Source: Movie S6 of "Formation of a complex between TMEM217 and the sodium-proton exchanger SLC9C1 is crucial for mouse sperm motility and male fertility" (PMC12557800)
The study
The authors examine TMEM217, a transmembrane protein made mainly in the testis, using Tmem217 knockout (KO) mice. They study sperm from the cauda epididymis, including their movement and cAMP signalling.

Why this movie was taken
It is one of a set filming wild-type sperm, KO sperm and drug-treated KO sperm after 10 or 120 min of incubation. Here, Tmem217 KO sperm were incubated for 120 min in capacitation medium with dbcAMP (a cell-permeable cAMP analog) and IBMX (a phosphodiesterase inhibitor). Single grayscale panel, with sperm bright on a dark background; no fluorescent marker is mentioned for this movie. Filmed at 50 frames per second and played at 20 (1/2.5 speed). The file has 336 frames, so about 6.7 s of real time if every recorded frame was kept. No clock or scale bar is visible in the frames supplied.

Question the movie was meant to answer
How do Tmem217 KO sperm behave after 120 min with dbcAMP and IBMX, and what proportion of them move, if any?

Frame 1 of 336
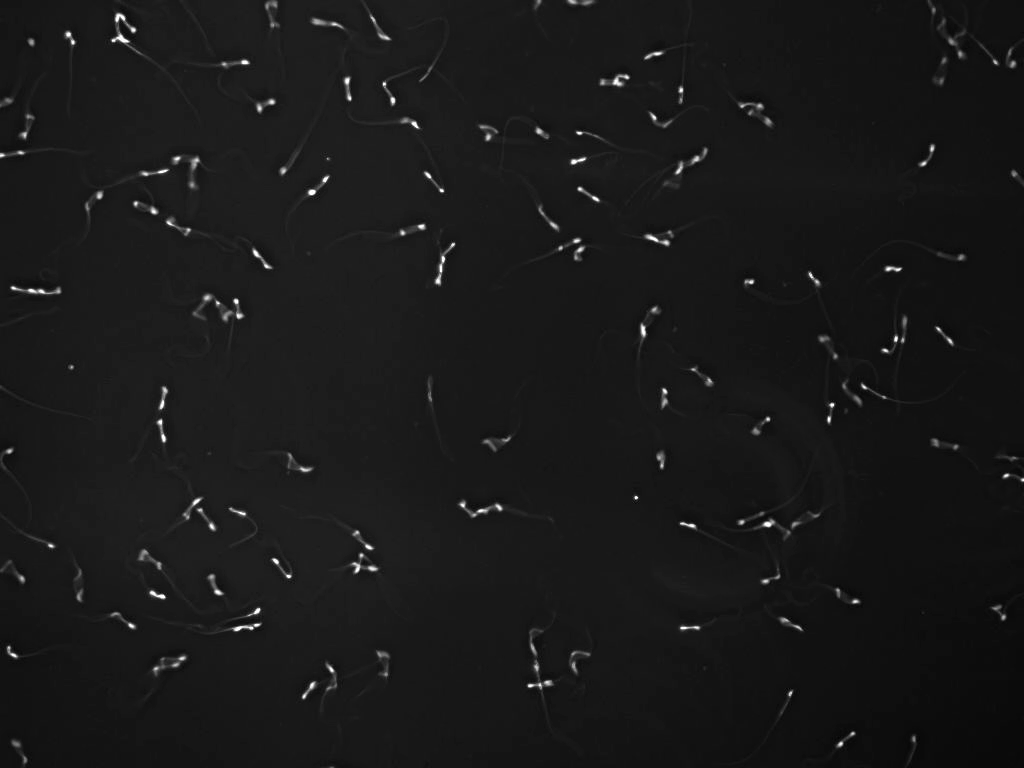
These are mouse sperm from the cauda epididymis, where they are stored mature but largely quiescent. Each has a compact head joined to a long flagellum: a mitochondria-wrapped midpiece, then a thinner principal piece. Scattered light makes the head and the region near it bright, while the distal tail is barely visible. In normal sperm, bicarbonate activates soluble adenylyl cyclase, cAMP rises and PKA is switched on. PKA-dependent phosphorylation speeds axonemal dynein-driven beating; over the following hour or two, capacitation, together with calcium entry through CatSper, can produce the deep, asymmetric bends of hyperactivation.

The experiment asks whether sperm lacking TMEM217 still have a working motor downstream of cAMP. dbcAMP enters the cell and stands in for missing cAMP, while IBMX slows cyclic-nucleotide breakdown, so movement would point to a fault in making or maintaining cAMP rather than in the axoneme itself.

After 120 min the KO population, roughly a hundred cells, is dispersed, with some overlapping but no large clumps. Their heads point in many directions and most visible tails are intact; some are nearly straight or gently curved, others sharply bent near the head. Such bends could be active beats or fixed postures, and faint tails may be moving or simply out of focus, so one frame cannot yet give the motile fraction.

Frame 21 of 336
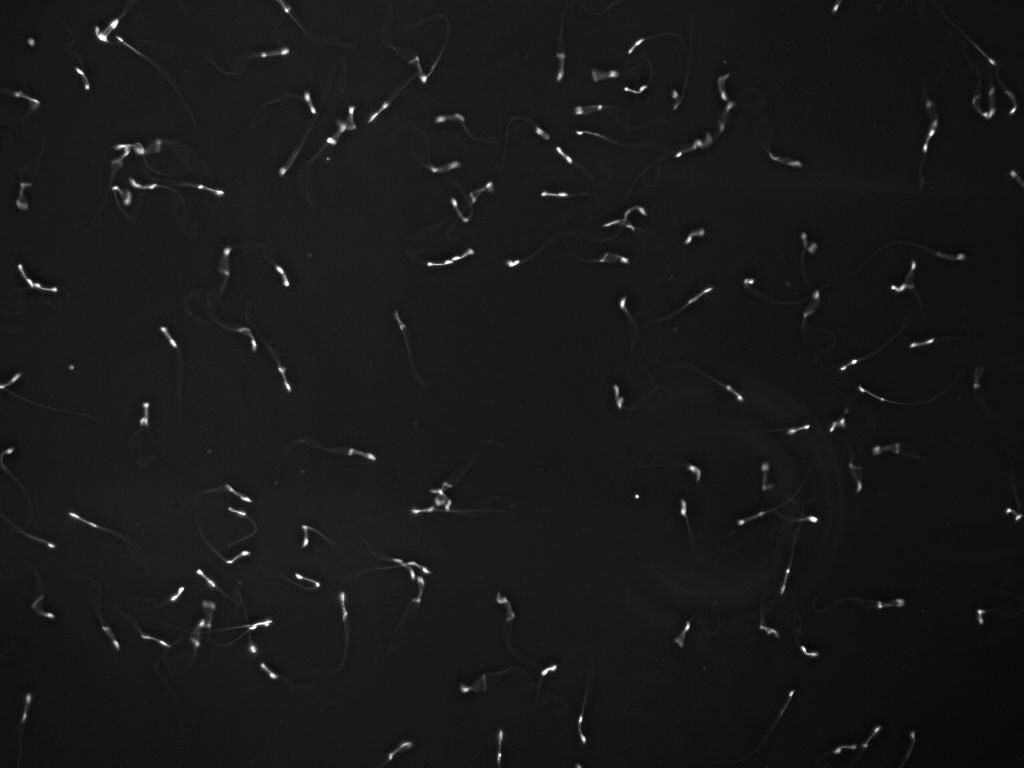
Most of these KO sperm are actively swimming, so their axonemes can convert ATP into bending without TMEM217. In about 0.4 s, many heads travel several head lengths in unrelated directions while some neighbours stay exactly in place, which rules out fluid drift. In the swimmers, the neck and midpiece bend to one side and then the other as the cell advances. This is what dynein sliding, switching between opposite sides of the axoneme, would produce. Probably dbcAMP, protected along with any endogenous cAMP by IBMX, is keeping PKA active; the untreated KO comparison is needed to call this rescue.

A minority, fifteen to twenty cells, hold the same place, most with an unchanged tail shape, including one with a fixed hooked tail, so some sharp bends are static postures. These sperm may be dead, damaged or unresponsive. Several swimmers bend deeply near the head, suggestive of hyperactivation, but this interval is too short to establish it.

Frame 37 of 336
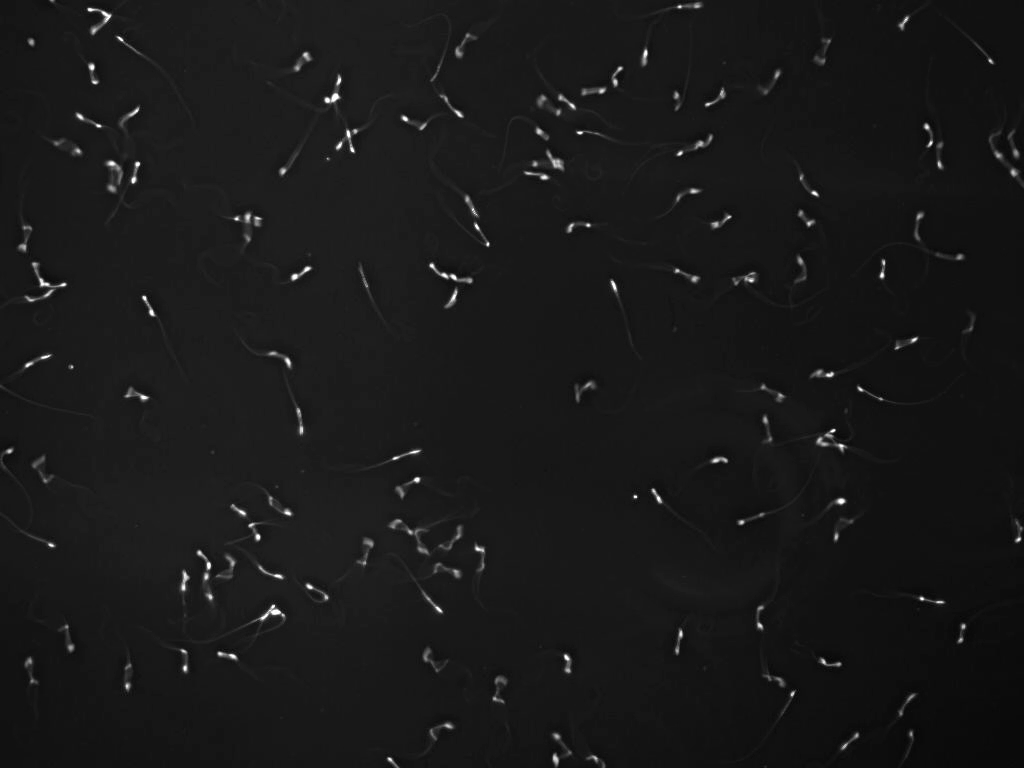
The KO flagella keep cycling rather than giving a single bend. In the 0.32 s covered here, one swimmer's tail straightens and curls at least twice while its head swings fast enough to blur, implying a beat of several hertz. Another swings its head from one side of its path to the other as it advances. Dynein activity is therefore probably switching across the axoneme in a sustained rhythm, supported by continuing ATP supply.

Cells that overlapped in a small group separate along different paths, so they were crossing rather than agglutinated. One cell alternates between a tight hook and a nearly straight shape with little net progress. This could be hyperactivated-like beating or a head lightly stuck to the glass. Most swimmers still progress, so uniform hyperactivation is not evident.

The same immotile cells remain fixed, between fifteen and twenty among roughly 110 visible, so my rough estimate is that well over three-quarters are motile.

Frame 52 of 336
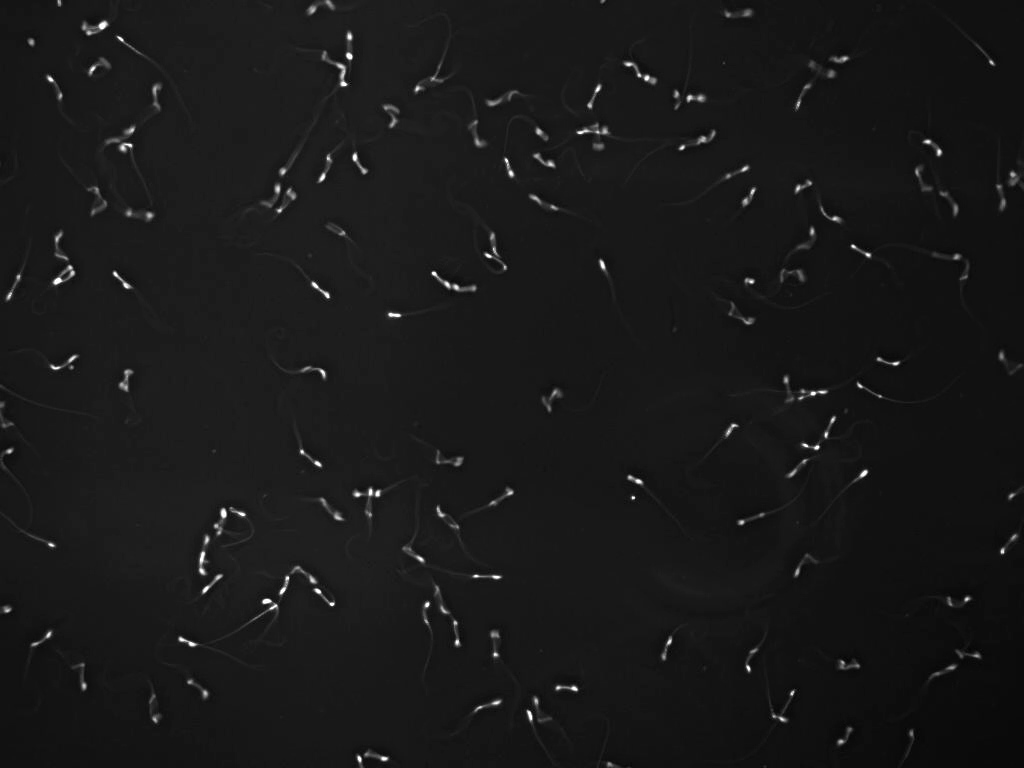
The KO axonemes produce bends in both directions. In about 0.3 s, one of two sperm swimming in line hooks one way near its head, straightens, bends the opposite way, then returns to its first shape. That is roughly one full cycle, or about 3 Hz, in this cell. Such a reversal needs opposing sets of dyneins to take turns, so the switching mechanism evidently works without TMEM217 under these drugs.

Similar beating gives different outcomes. Both in-line cells advance, and a neighbour progresses with modest head swings, but another cell repeatedly reorients its head while hardly travelling. Strong, low-progress beating is compatible with hyperactivation, where CatSper calcium entry makes bends deeper and more asymmetric, but adhesion or swimming out of plane could look alike. Cells probably differ in calcium, drug response or contact with the glass.

The fixed cells, including the one with the hooked tail, still do not recover, so my estimate of the motile majority stands.

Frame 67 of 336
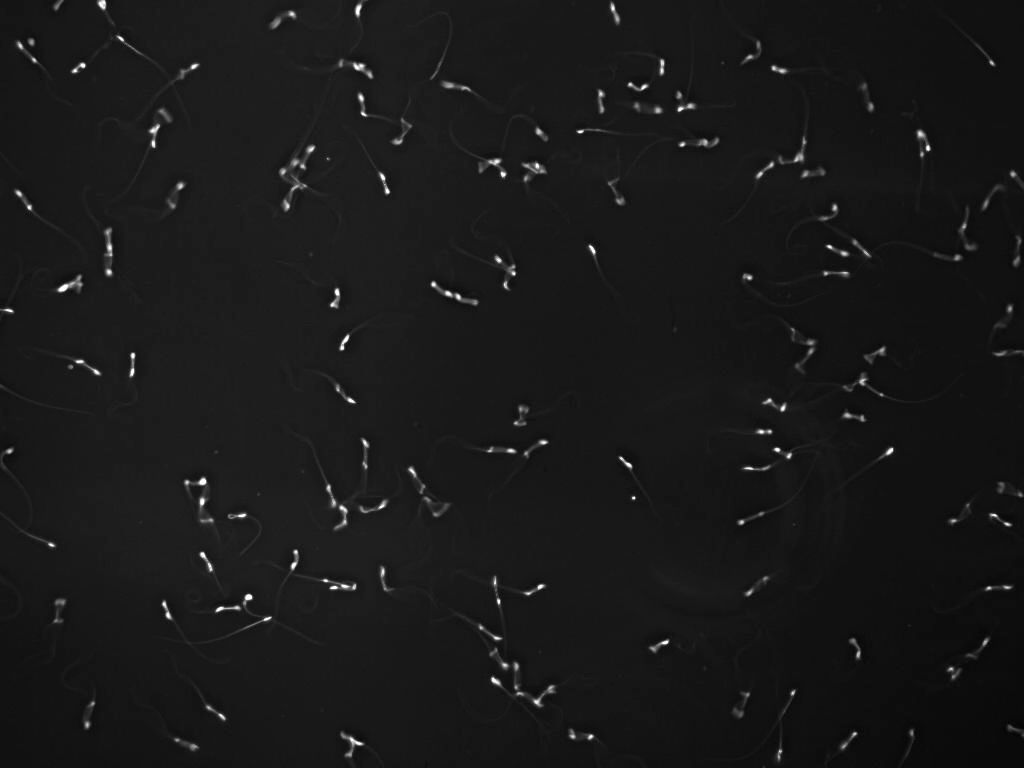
The KO sperm are swimming at graded strengths rather than dividing simply into active and inert. In about 0.3 s, one swimmer advances by roughly half a tail length, passing from a wide head swing to a nearly straight midpiece, back to a wide swing and straight again. Each straight phase probably marks a reversal of the bend, about 0.16 s apart. That fits the earlier estimate of about 3 Hz if two reversals make a cycle.

Two sperm in the emptier centre move only about a third as far, with shallow bends. Their axonemes work but deliver less thrust, probably because PKA activation, calcium or ATP supply differs between cells, though out-of-plane swimming could also shorten the visible path.

Beside the fixed hooked-tail sperm, overlapping cells bend vigorously with little travel, and one sweeps its midpiece against the hooked cell's head. The hooked cell swivels by roughly 25° as this happens, its curved tail turning with the head, then lies still again. It is therefore immotile but moved passively by its neighbour, so it is at most loosely held to the glass. Slow cells count as motile, so the estimated majority holds.

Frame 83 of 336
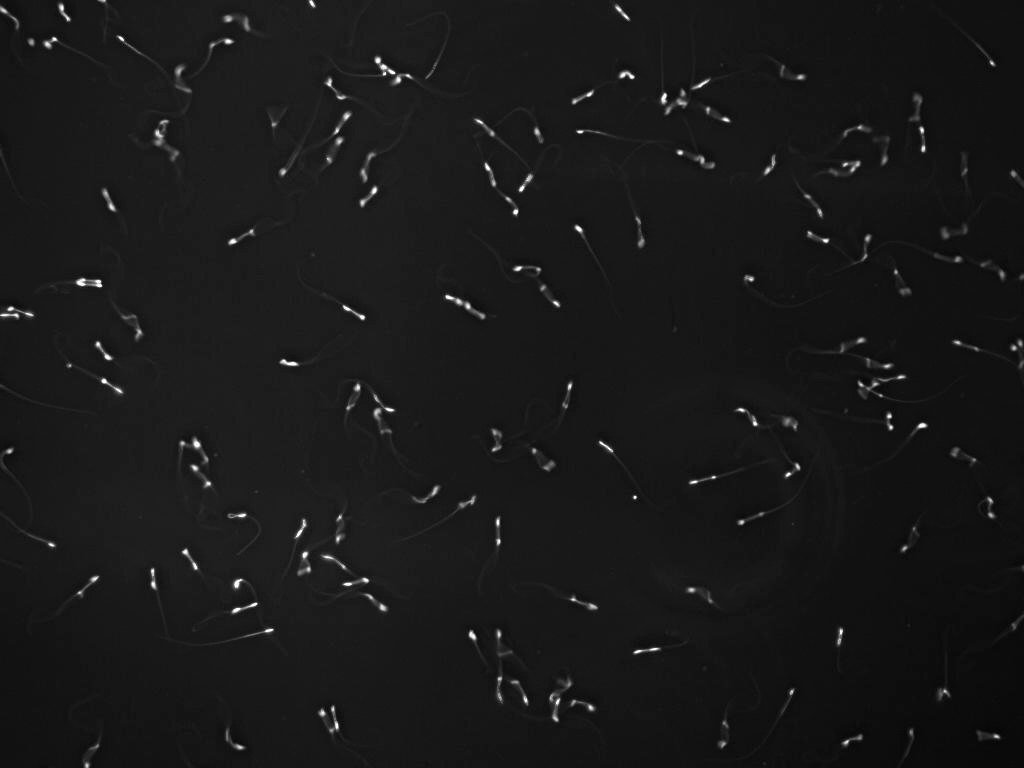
The KO sperm are turning alternating bends into forward travel, with left and right bends roughly balancing in at least some cells. One relatively isolated swimmer covers about half a tail length in 0.32 s on a fairly straight path; its head tilts, levels, tilts and levels again, a cycle of about 0.2 s, or 4 to 5 Hz. This is somewhat faster than my earlier 3 Hz example, so beat rate probably varies between cells. A strongly one-sided beat would tend to turn the cell, so this one looks activated rather than hyperactivated.

The two weak swimmers in the emptier centre again creep forward with shallow bends. Their low thrust now spans two intervals, favouring a lasting difference, perhaps in PKA activity or ATP supply, over a brief pause, though their swimming plane could still contribute.

Two sperm near each other diverge along separate paths, while the hooked-tail cell and other fixed cells do not recover. The estimated motile majority is unchanged.

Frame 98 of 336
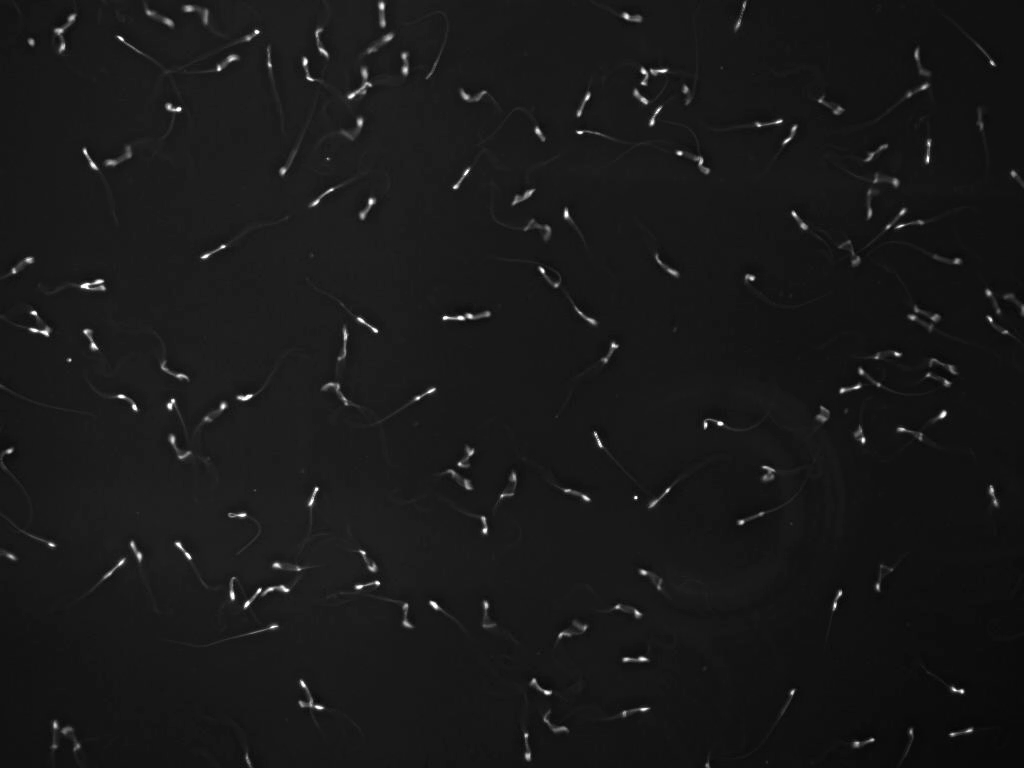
The KO sperm include fast as well as weak swimmers. One swimmer in the clearer area left of centre travels about half a tail length in 0.3 s. Its head swings from one side of its path to the other and back twice, giving a cycle of roughly 0.15 s, or 6 to 7 Hz. This is faster than my earlier 3 to 5 Hz examples and suggests strong dynein activity, probably through PKA. Its balanced swings and steady path indicate activated rather than hyperactivated swimming.

By contrast, the cell near the fixed hooked-tail sperm remains almost in place, with its flagellum curling deeply and mostly to one side. One-sided bending fits raised flagellar calcium, but tethering to the glass could also produce it.

Three sperm crowded together draw apart as one swims off, again arguing against firm agglutination. One weak swimmer in the centre continues to creep, strengthening the case for lasting differences between cells. The fixed cells do not recover, leaving the estimated motile majority unchanged.

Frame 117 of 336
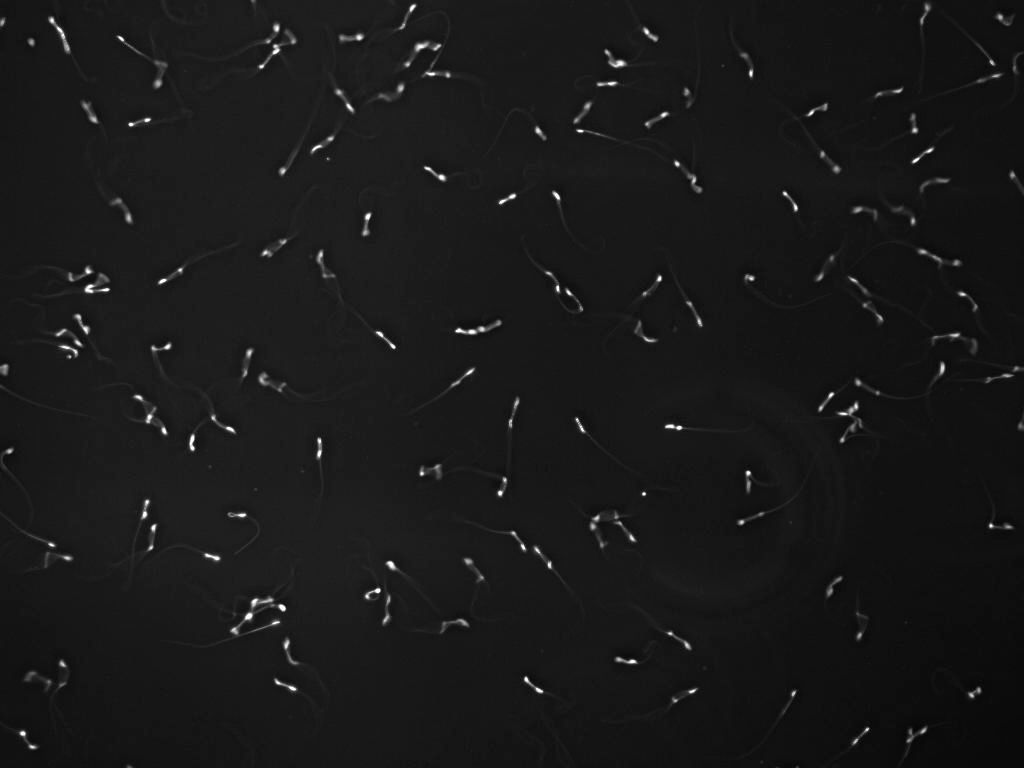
The KO sperm keep propelling themselves independently. Over this 0.38 s, two sperm whose tails initially cross swim apart in opposite directions, each moving away head first under its own flagellar thrust. Just above them, a third advances by several head lengths, its midpiece passing from wide swing to straight to hooked, then wide and straight again. The straight phases are about 0.2 s apart, giving roughly 2.5 Hz if they are opposite half-beats or 5 Hz if they complete a cycle. dbcAMP is probably still sustaining PKA-driven dynein activity.

A nearby weak swimmer creeps only about a third as far with shallow bends, supporting cell-to-cell variation.

Several sperm at the lower left beat strongly but stay bunched beside a fixed, straight-tailed cell. They are perhaps stuck to it, to one another or to the glass, so local adhesion is possible despite the separations seen earlier. Another immotile sperm stays sharply folded near its head. The fixed cells show no recovery, so the estimated motile majority stands.

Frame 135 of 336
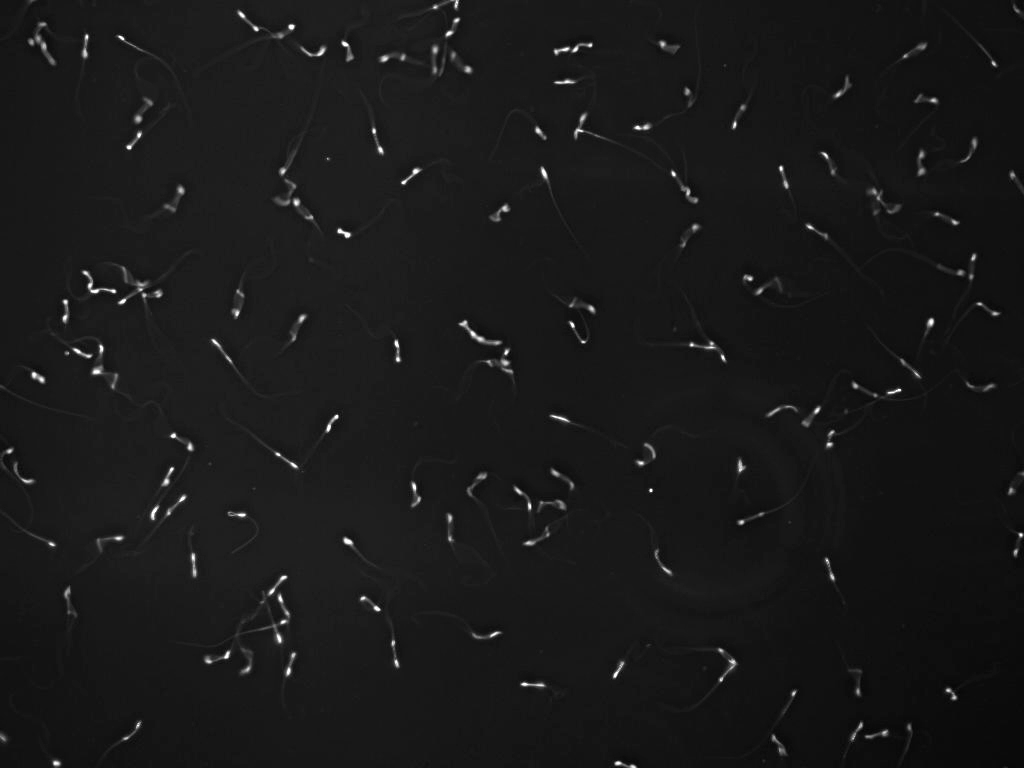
The KO sperm are steering as well as swimming, and the balance of left and right bends probably decides which. Over 0.36 s, a sperm just below the immotile, sharply folded cell swings its heading by roughly a right angle while hardly advancing, its curved tail ending nearly straight. This fits a temporarily one-sided beat, perhaps from local calcium entry, though a head caught on the glass could also pivot.

Two cells nearby instead travel steadily in opposite directions. One goes from wide swing to straight to wide again in about 0.24 s, near 4 Hz, within the earlier range, so dynein-driven rhythm is holding up.

The bunch at the lower left fans out, with some heads further apart although tails still overlap. As it does so, the straight-tailed immotile sperm among them is carried roughly a head length without beating, so the swimmers are dragging it, by weak contact or by the flow they make. The swimmer nearest the fixed hooked-tail sperm turns away short of its tail, so this interval does not test how firmly that cell is held. The estimated motile majority stands.

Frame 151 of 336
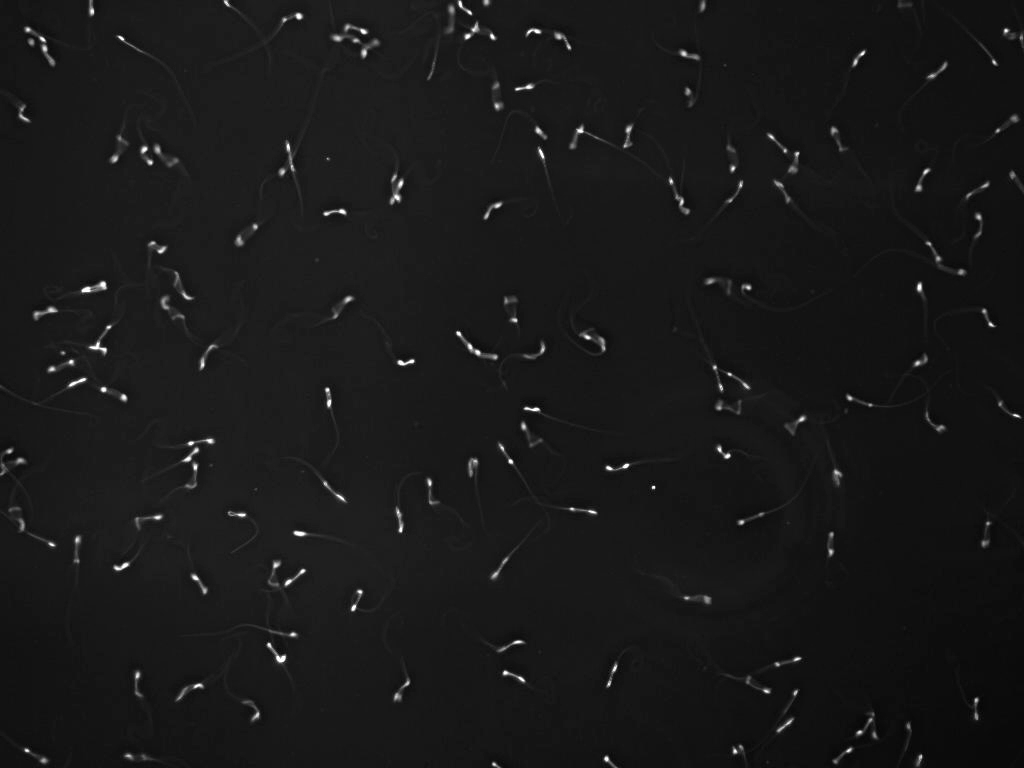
The KO sperm swim at a vigorous pace, and one cell now allows a rough speed. In the left half of the field, it travels about half its visible tail length in 0.32 s. If its flagellum is the usual mouse length of about 120 µm, that is perhaps 150 to 200 µm/s, which needs sustained ATP use by dynein. Its midpiece straightens about every 0.1 s between bends, giving roughly 5 Hz if the straight phases are opposite half-beats. A neighbour ahead of it moves about half as far with a shallower beat, again showing uneven motor output under the same drugs.

Two swimmers just above them meet, overlap and pass, one leaving toward the left and the other in the opposite sense. Their heads and tails do not stick. The central group spreads apart, and the lower-left bunch loosens further, so lasting agglutination there now looks unlikely.

The straight-tailed immotile sperm in that bunch is again dragged, its tail swinging as the swimmers pull away, and a gently curved one toward the right edge slides about a head length while swimmers cross it. Neither beats, so both are moved passively. The folded and hooked-tail cells stay still, and the estimated motile majority stands.

